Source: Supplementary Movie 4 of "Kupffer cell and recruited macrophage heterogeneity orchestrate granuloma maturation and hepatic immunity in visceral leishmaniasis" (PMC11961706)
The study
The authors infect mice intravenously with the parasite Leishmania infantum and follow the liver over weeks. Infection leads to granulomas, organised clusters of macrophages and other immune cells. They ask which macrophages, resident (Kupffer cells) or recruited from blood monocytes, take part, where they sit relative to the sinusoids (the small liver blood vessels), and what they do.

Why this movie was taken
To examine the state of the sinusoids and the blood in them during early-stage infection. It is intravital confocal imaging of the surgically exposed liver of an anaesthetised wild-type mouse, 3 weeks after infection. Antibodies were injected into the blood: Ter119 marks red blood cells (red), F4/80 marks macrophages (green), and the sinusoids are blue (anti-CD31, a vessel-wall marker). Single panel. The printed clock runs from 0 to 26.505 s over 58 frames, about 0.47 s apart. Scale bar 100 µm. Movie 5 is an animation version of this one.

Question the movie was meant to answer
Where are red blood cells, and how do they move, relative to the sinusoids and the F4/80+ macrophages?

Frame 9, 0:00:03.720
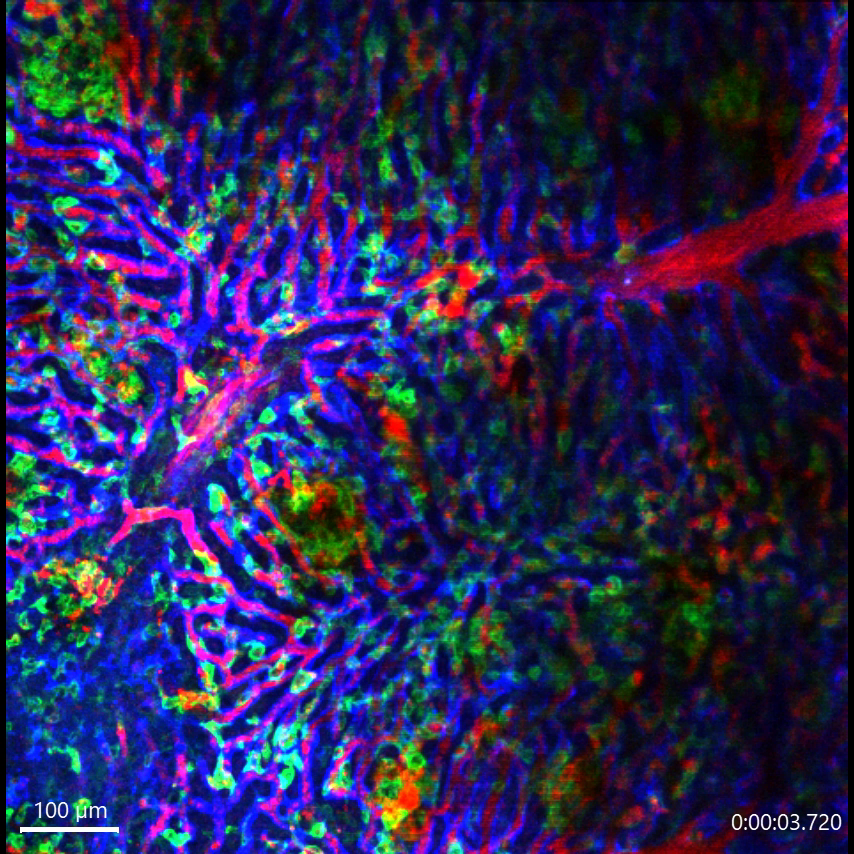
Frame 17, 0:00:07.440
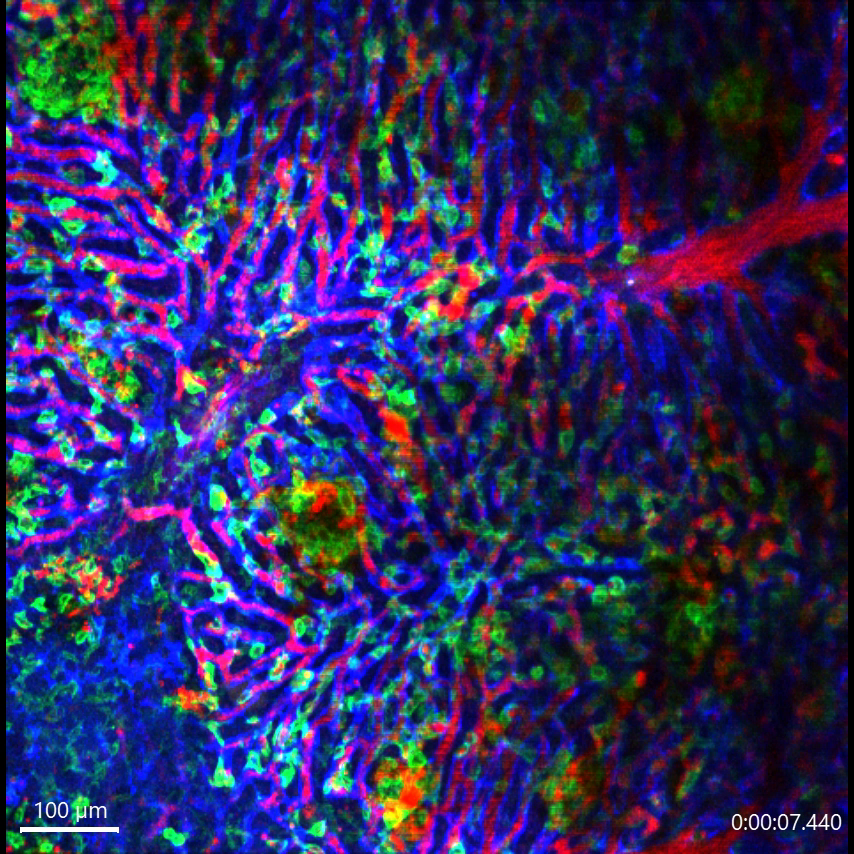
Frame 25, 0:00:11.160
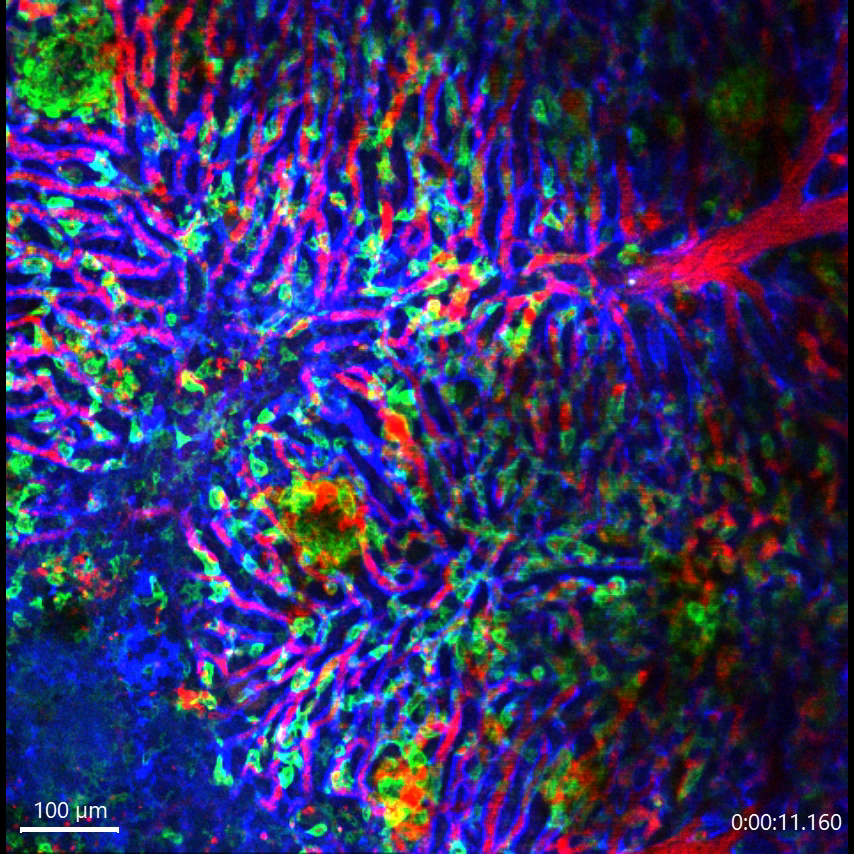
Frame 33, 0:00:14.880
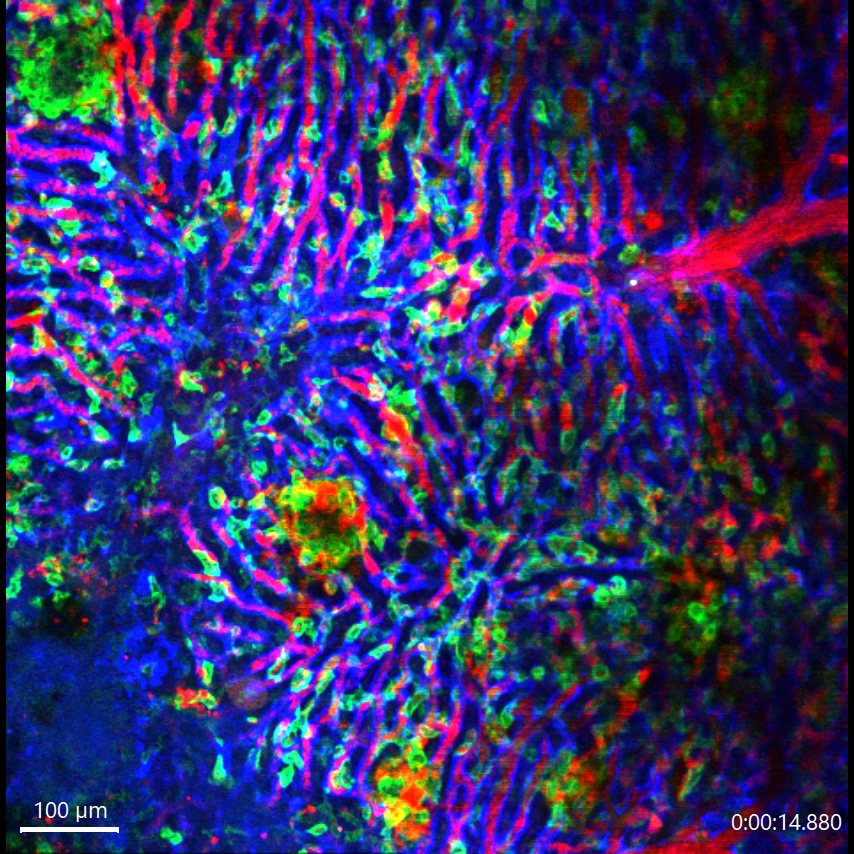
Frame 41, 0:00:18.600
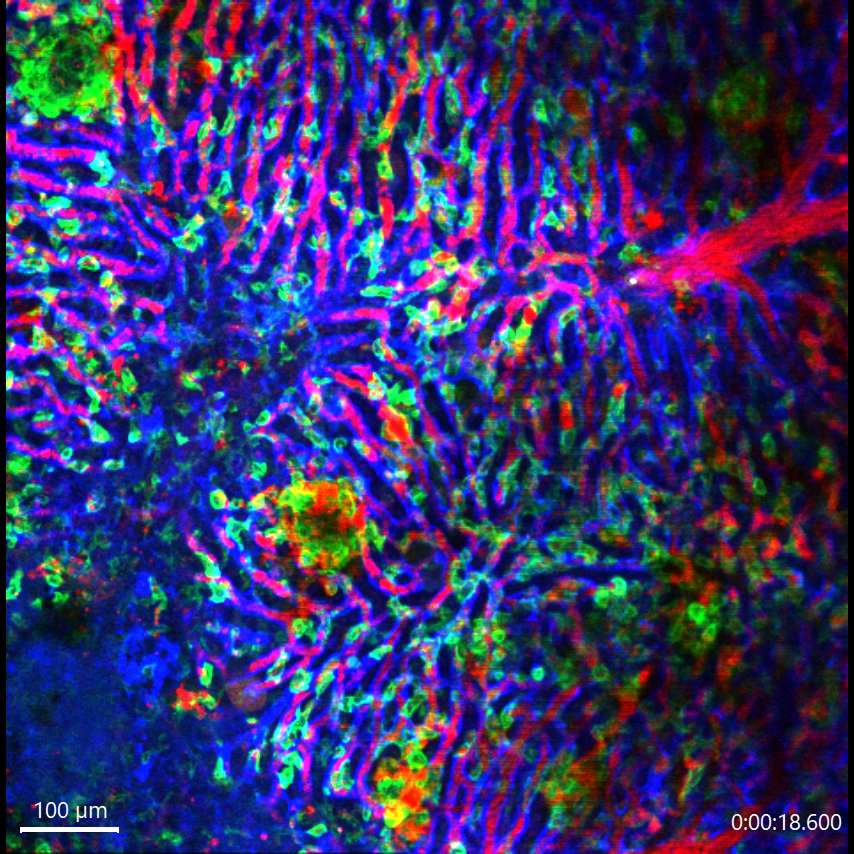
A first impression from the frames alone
A converging vessel hub and its channel are lined by CD31 but nearly lack red cells. Frames: sinusoids converge on this hub and a straight CD31-lined channel leaves it. Ter119 stays sparse in the hub and channel, while sinusoids just below and beside it contain strong Ter119. CD31 is sharp, so the vessel is in the plane. Inference: this stretch may carry mainly plasma, be closed, or be starved because red cells are diverted or held upstream, including near the large cluster. A section through only its wall is another explanation. The notes treat stalled full vessels but not persistently empty ones.

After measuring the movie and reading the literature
"Empty" liver vessels mostly do contain red cells
In one infected mouse liver, the small vessels meeting at a hub and the channel leaving it were said to stay empty of red blood cells, but red-cell signal is present in 8 of 8 of those vessels and in the channel for the last 34 of 58 frames, leaving only the tiny meeting point itself poor in red cells.

The question was whether small vessels converging on a hub beside a macrophage cluster, and a straight channel leaving it, lack red cells. Three things count against a simple dismissal. There is no z-stack or plasma tracer, so the cause of the early emptiness cannot be tested. The channel really is nearly red-free in frames 10-18 (at least half filled in 0 of 9). And the junction itself stays poor in red to the end, at the 4th-11th percentile of comparable tissue, as low as a control area without red cells.

The claim of a lasting deficit still fails. In frames 25-58 the channel vessel is at least half filled with red signal in 34 of 34 frames, in all four segments; the dark band beside it passes the same test in 0 of 34. All 8 of 8 vessels approaching the junction contain red (63-151, against 19 in the gaps). Over three tile sizes the whole hub lies at the 36th-45th percentile and the channel region at the 44th-52nd, although the narrow channel strip alone is below average (21st-27th). Bleed-through from the macrophage stain is too small to explain the signal.

Part of the impression comes from anatomy. The widest empty-looking band lies between two CD31 vessels and has less CD31 than either. I infer that it is a plate of liver cells; no marker shows this.

For the early frames, an optical cause is likeliest but not shown. In one segment of the channel the CD31 profile has no lumen dip until frame 19; the dip then opens as red rises, and the whole field jumps between frames 20 and 21. In the other three segments the two walls are not separately resolved, and red rises gradually rather than at once. I put a passing wall section at about 75% and a vessel briefly empty, then filled, at about 20%. At the junction, a macrophage or a wall section would fit equally.

Movie 5 is the same recording and shows the same red-filled vessels. The only independent recording, at 6 weeks, has red in 8 of 9 spokes of its hub. There is no uninfected red-cell movie.

The source paper's Supplementary Fig. 3a plots red-cell tracks for this field, along the channel vessel and most spokes, with few at the junction. The text says that red cells flow in sinusoids. A study of another Leishmania species found no sinusoidal obstruction, and uninfected mice have non-perfused areas. What remains is one small junction of unknown cause, in one mouse.

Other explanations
1. The channel was truly without red cells for about 4 s (frames 10-18) and then filled: about 20%. For: bright CD31 with little red, gradual filling. Against: CD31 geometry and field position change at the same time. Needs a z-stack or plasma tracer; cannot be run.
2. Persistently plasma-only, closed or starved channel and spokes: about 1%. Against: 34 of 34 late frames and 8 of 8 spokes contain red, and the authors' tracks.
3. Separate local question, the junction core: persistently low red is seen. A Kupffer cell at the junction (F4/80 143 within 8 px) or a wall section both fit; cannot tell.
4. Diversion by the nearby large cluster: under 2%; nothing tests it, and the adjacent spoke has mean red 96.
5. Channel red is F4/80 bleed-through: under 5%; the lowest red/green ratios are far too small.

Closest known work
Nearest, opened: PMC11961706 (source), same field, whose track map runs through these vessels; same data, opposite of the claim. PMC8625948 (passages opened): L. donovani at 24 weeks, non-obstructive sinusoidal dilation, no increased red-cell or platelet aggregation; agrees with open sinusoids, but another species, late and fixed tissue. PMC3932198 (passages opened): intravital counts of perfused sinusoids in uninfected middle-aged mice, with non-perfused areas in controls; shows that unperfused patches need no infection, but no hubs. PMC9808741 (opening only, not opened): perfusion failure after ischaemia-reperfusion. Nothing established is left as new; only a red-poor junction core a few cells wide remains unexplained.

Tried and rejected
Raw comparison with bright sinusoids (59-63 against 98-102) was replaced by CD31-matched tiles because dim neighbours are lower still (34-40). My first occupancy measure took the maximum over 10 rows, which inflates filling; replaced by a 3-row mean with the dark band as negative control. My first statement that red lies between two walls was narrowed to one of four segments. Flow direction from kymographs: 0.465 s per frame is too slow; one SW line lay mostly in parenchyma and was discarded. Flicker (0.38 in the channel, 0.13 in a static spot) is not proof of flow: a filled spoke (0.08) and the large vessel (0.07) flicker little, and dim signal adds noise. Five literature searches found no report of persistently red-cell-free hubs.

